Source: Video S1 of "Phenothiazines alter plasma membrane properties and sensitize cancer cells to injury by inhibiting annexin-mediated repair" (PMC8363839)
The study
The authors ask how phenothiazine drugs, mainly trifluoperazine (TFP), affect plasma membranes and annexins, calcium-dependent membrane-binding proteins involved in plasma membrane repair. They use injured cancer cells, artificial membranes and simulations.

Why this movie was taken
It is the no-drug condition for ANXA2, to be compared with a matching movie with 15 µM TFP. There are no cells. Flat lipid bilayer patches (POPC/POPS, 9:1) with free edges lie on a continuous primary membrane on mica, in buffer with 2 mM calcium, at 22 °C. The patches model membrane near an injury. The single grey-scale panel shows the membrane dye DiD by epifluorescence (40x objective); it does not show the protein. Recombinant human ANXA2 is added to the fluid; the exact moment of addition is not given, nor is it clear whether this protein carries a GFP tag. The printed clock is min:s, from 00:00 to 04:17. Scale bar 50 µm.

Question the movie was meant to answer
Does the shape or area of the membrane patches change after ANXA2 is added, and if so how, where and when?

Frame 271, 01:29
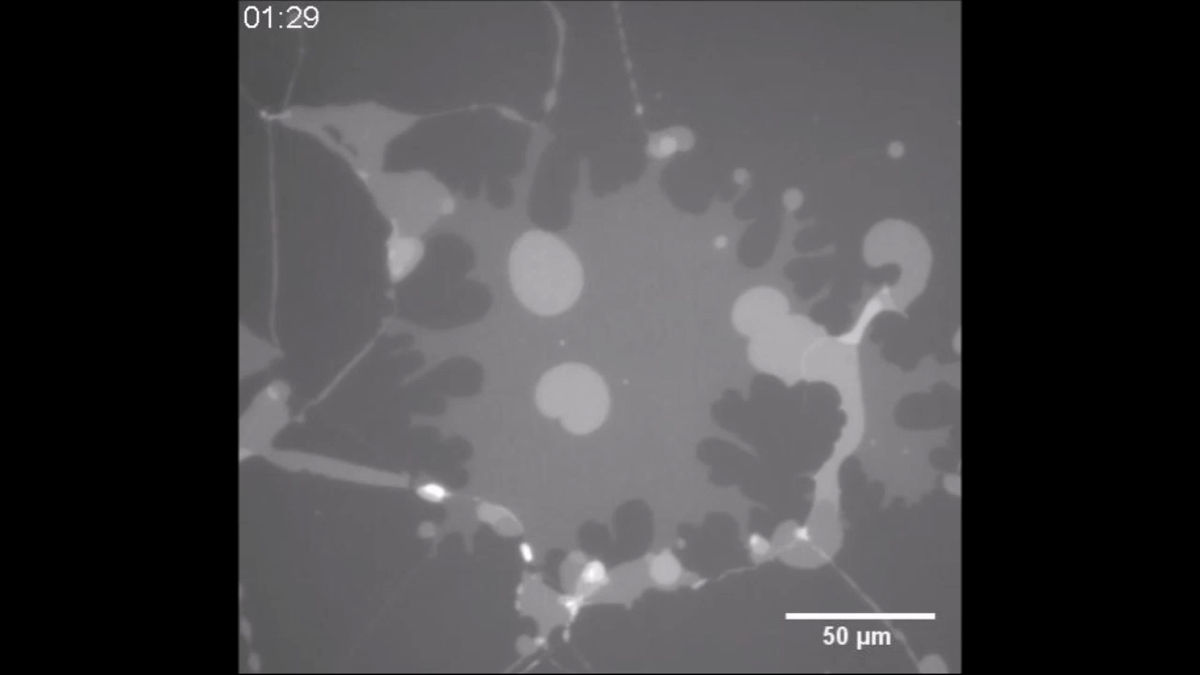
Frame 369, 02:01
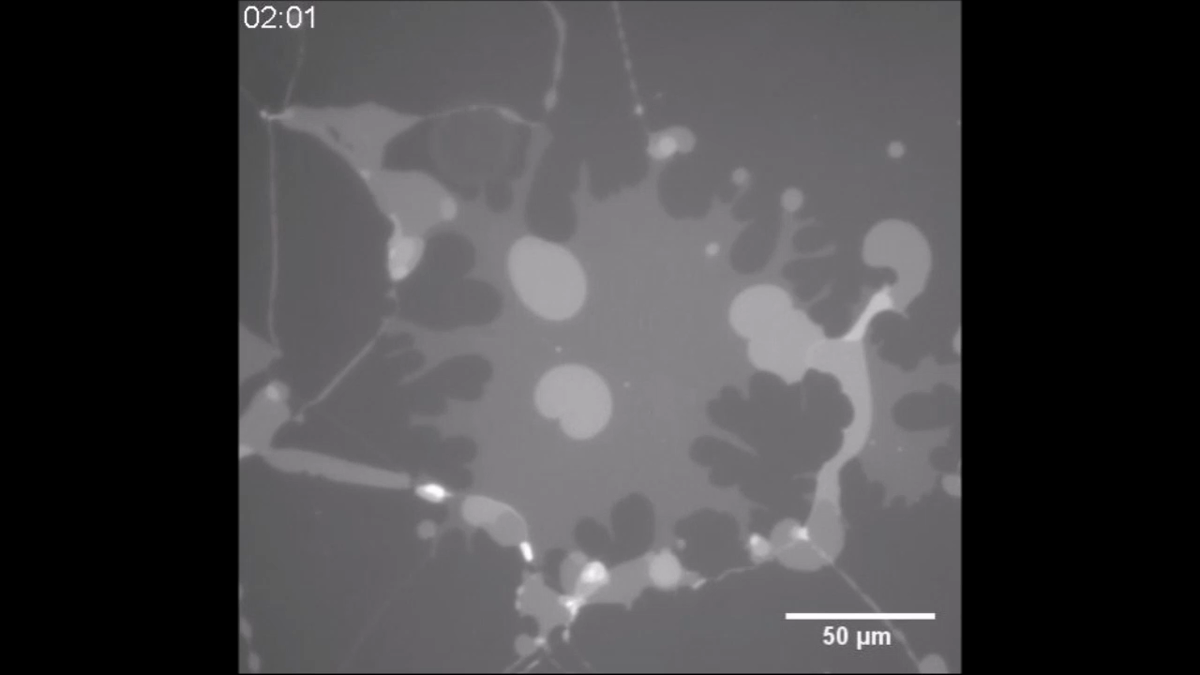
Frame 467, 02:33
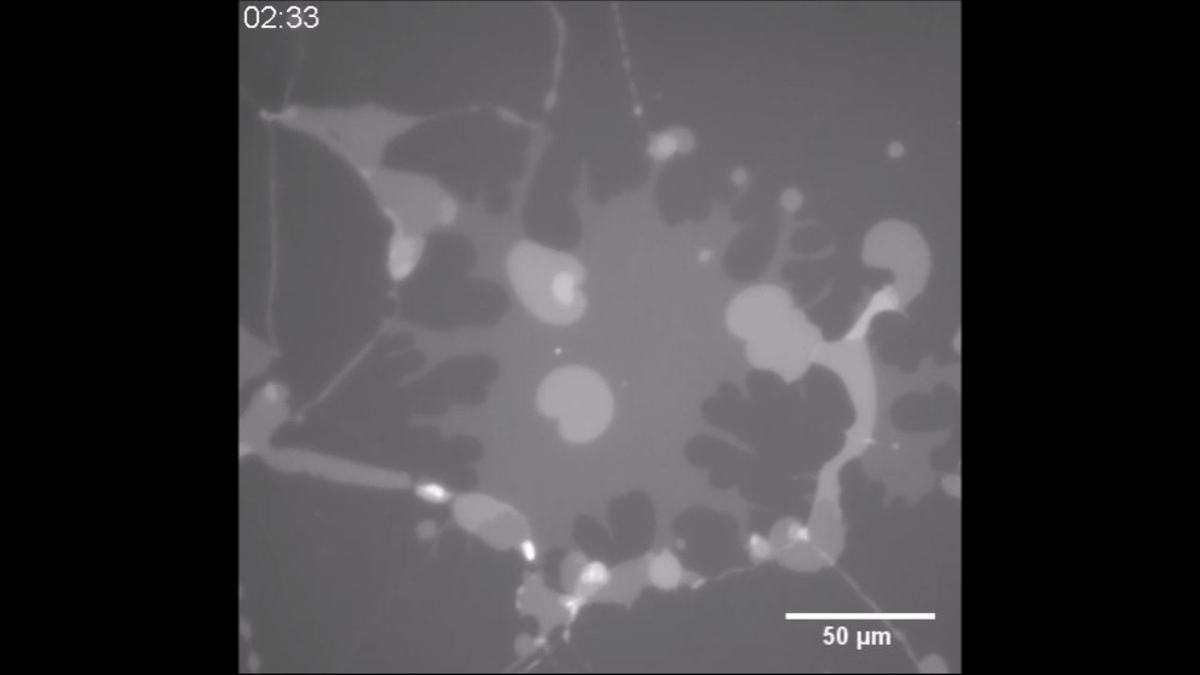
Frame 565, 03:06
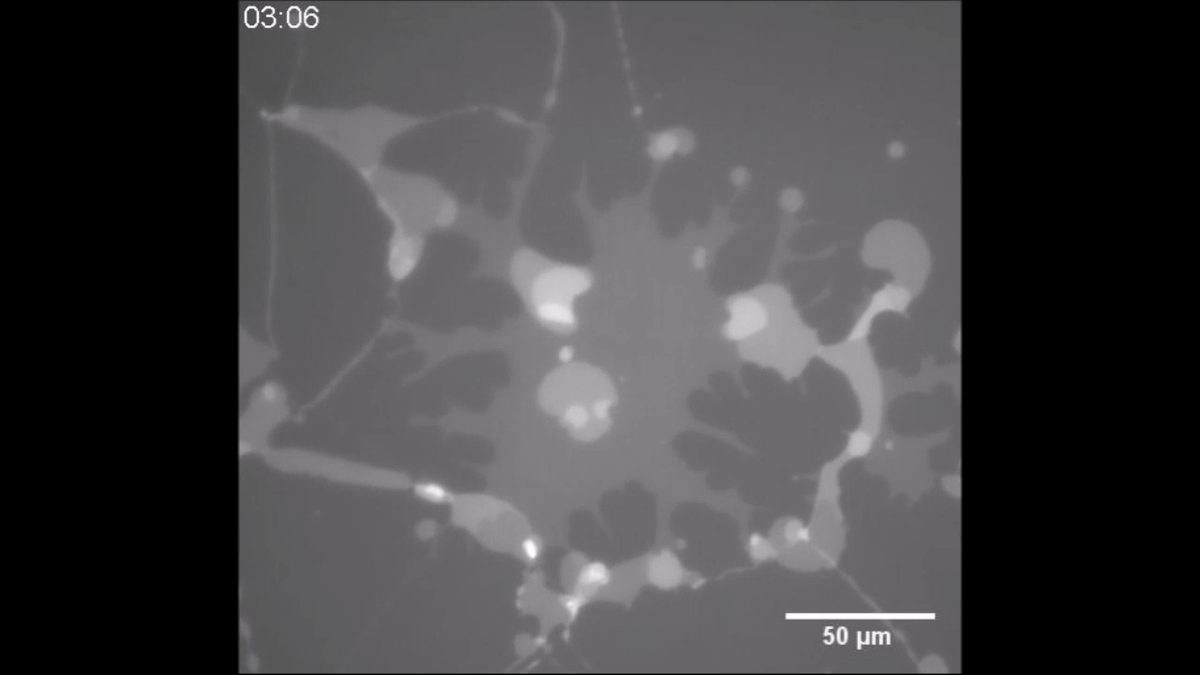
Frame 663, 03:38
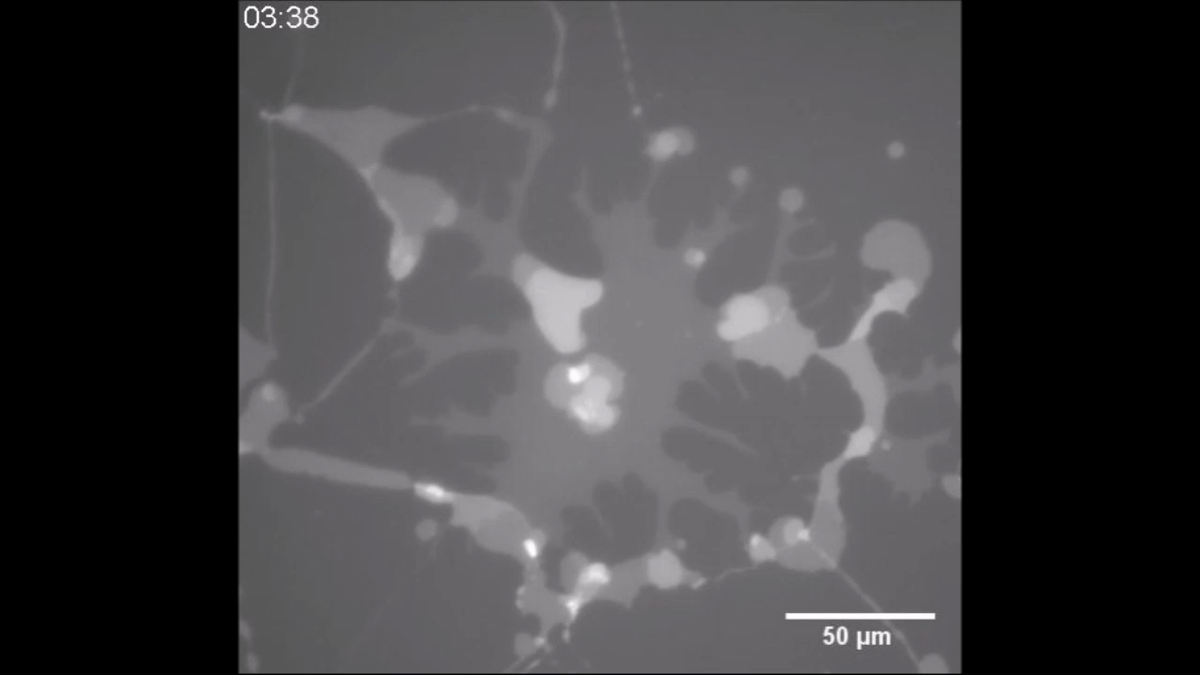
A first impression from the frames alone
Three separate discs enter a second, folding phase one after another, about two minutes after the first response. After a long smooth phase, each disc gains a brighter body beside an indented margin: upper-left at about 02:24, right cluster at about 02:39, lower-left at about 02:51 and again at 03:01. The discs are tens of µm apart, so near-synchrony suggests a shared cause rather than local accidents. Over the same period the main patch's retreat roughly doubles in rate (notes). Possible causes are slow build-up of ANXA2 on the discs, ANXA2 bridging between layers, loss of lipid supply so that slack pouches fold, or a change in pressure inside closed blebs. Earlier annexin work (PMC6037701, cited in the notes) describes blebs then folds, so the order is not new. The staggered synchrony and the coupling to patch retreat may be.

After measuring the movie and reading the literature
Membrane blebs fold late, within 40 seconds
In one artificial membrane patch, about two minutes after a repair protein raised flat round blebs, brighter folds began on all three main blebs within about 40 seconds, and the sheet shrank about twice as fast for a while; the cause was not tested.

The late folding is real in this one patch. ANXA2 first raises smooth round discs, starting at 26-33 s and nearly full size by about 100 s. Then all three main discs fold: the upper-left at 02:23, the right cluster at 02:36, the lower-left at 02:50 and 03:01. Each fold starts as a bright point on the disc margin and spreads into a flat body, while the margin beside it notches back to patch level. A body stands above its disc by about as much as the disc stands above the patch (0.27-0.31 against 0.30-0.34). This suggests a second round of stacking, which is inference.

Is there a shared clock? Of 17 bright sites, 6 start at 144-181 s after a gap of 61 s, including one defect in plain patch. Against this, 10 start at 30-83 s along border and strands, a second plain-patch defect and the lower-left pouch stay quiet, and one small disc is late at 198 s. Chance clustering of the three disc onsets is about 4%, counted after the fact. Synchrony is therefore suggestive only.

Patch retreat doubled, from 22-25 to 52 µm²/s, then fell; the rise was clear in 7 of 8 sectors and slight in one. Area conservation would predict this if bodies pull in membrane. But the dye sum, which closed to nearly 90% in the first phase, accounts for only about a quarter of the loss in the second, so transfer is not shown. A focus step at 125-129 s and drifting particles blur which came first and leave a fluid disturbance as a possible trigger.

With TFP, the largest of nine objects followed gained bright caps 260-280 s after forming, without visible retreat. One disc suggests that retreat is not needed. ANXA4 rolls instead.

The tests of cause (protein imaging over time, dose, wash-out, protein-free control, more patches) cannot be run on these files.

The source text reports folding and blebbing but, where I read it, no second phase. Fig. 3B shows the folded end state, with two panels in reverse order to the movie. The nearest paper, PMC6037701, already gives blebs first, folds minutes later, retreat by area conservation, and slow diffusion of annexin under the patch. What is left as new is detail: fold times per bleb, a roughly fixed brightness step and a passing rise in retreat. Interest is modest.

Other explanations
1. Retreat or loss of lipid supply causes folding (0.1). For: same window. Against: in Video S2 one disc folds although the patch does not visibly retreat (by eye; not measured); in Video S1 retreat was slowing before folding. Order within 10 s is unresolved because of the focus step.
2. Fluid disturbance, refocusing or a second arrival of protein (0.15). For: a focus step at 125-129 s and a floater at 118-139 s come less than 20 s before the first fold. Against: onsets spread over 37 s with no clear front (by eye); a floater at 163-169 s brings no matching burst. Not excluded.
3. Independent local accidents (0.15). For: onsets 10-14 s apart, early sites scattered over 30-83 s, unresponsive pouch and defect, one patch. Against: 6 late sites cluster after a 61 s gap, one at a plain-patch defect.
4. Pressure change inside closed blebs (0.05). Against: flat tops at a fixed level suggest flattened pouches, and the defect had no visible bleb at onset. Pressure was not measured.
5. Imaging artefact. Rejected as the source of the bodies: a local growing step of about +0.27 with a margin notch.

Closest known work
Nearest, PMC6037701 (opened): same patches, lipids and 58 nM ANXA2; blebs first at defects, folds minutes later, retreat by area conservation, and a proposed cause of the delay. It attributes folding mainly to ANXA1 and ANXA6, as linear protrusions. Left as new, in the passages I read: fold times per bleb for ANXA2, folds starting on bleb margins with a roughly fixed brightness step, and a temporary doubling of retreat. PMC9800579 (opened) restates blebbing then folding and shows ANXA1/2 holding patch edges to the support. PMC7226303 (opened) is a review naming blebbing/folding for ANXA1/2. PMC6168566 (seen in a check, not opened): ANXA2 bridges membranes.

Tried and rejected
Area by connected component jumped when bridges broke and when a floater crossed the reference region; replaced by covered area inside the first outline. The 120-130 s slope was dropped because of the focus step. The dye sum does not close in the second phase, so no transfer of lipid is claimed. Automatic disc statistics in Video S2 were unstable before about 200 s and around the refocus; the claim rests on images. Box contrast for the two plain-patch defects was contaminated by the nearby disc; the second defect is judged by eye. A disc-size trigger is unlikely but not excluded: two discs were flat for 40 s, the lower-left still grew 7%.

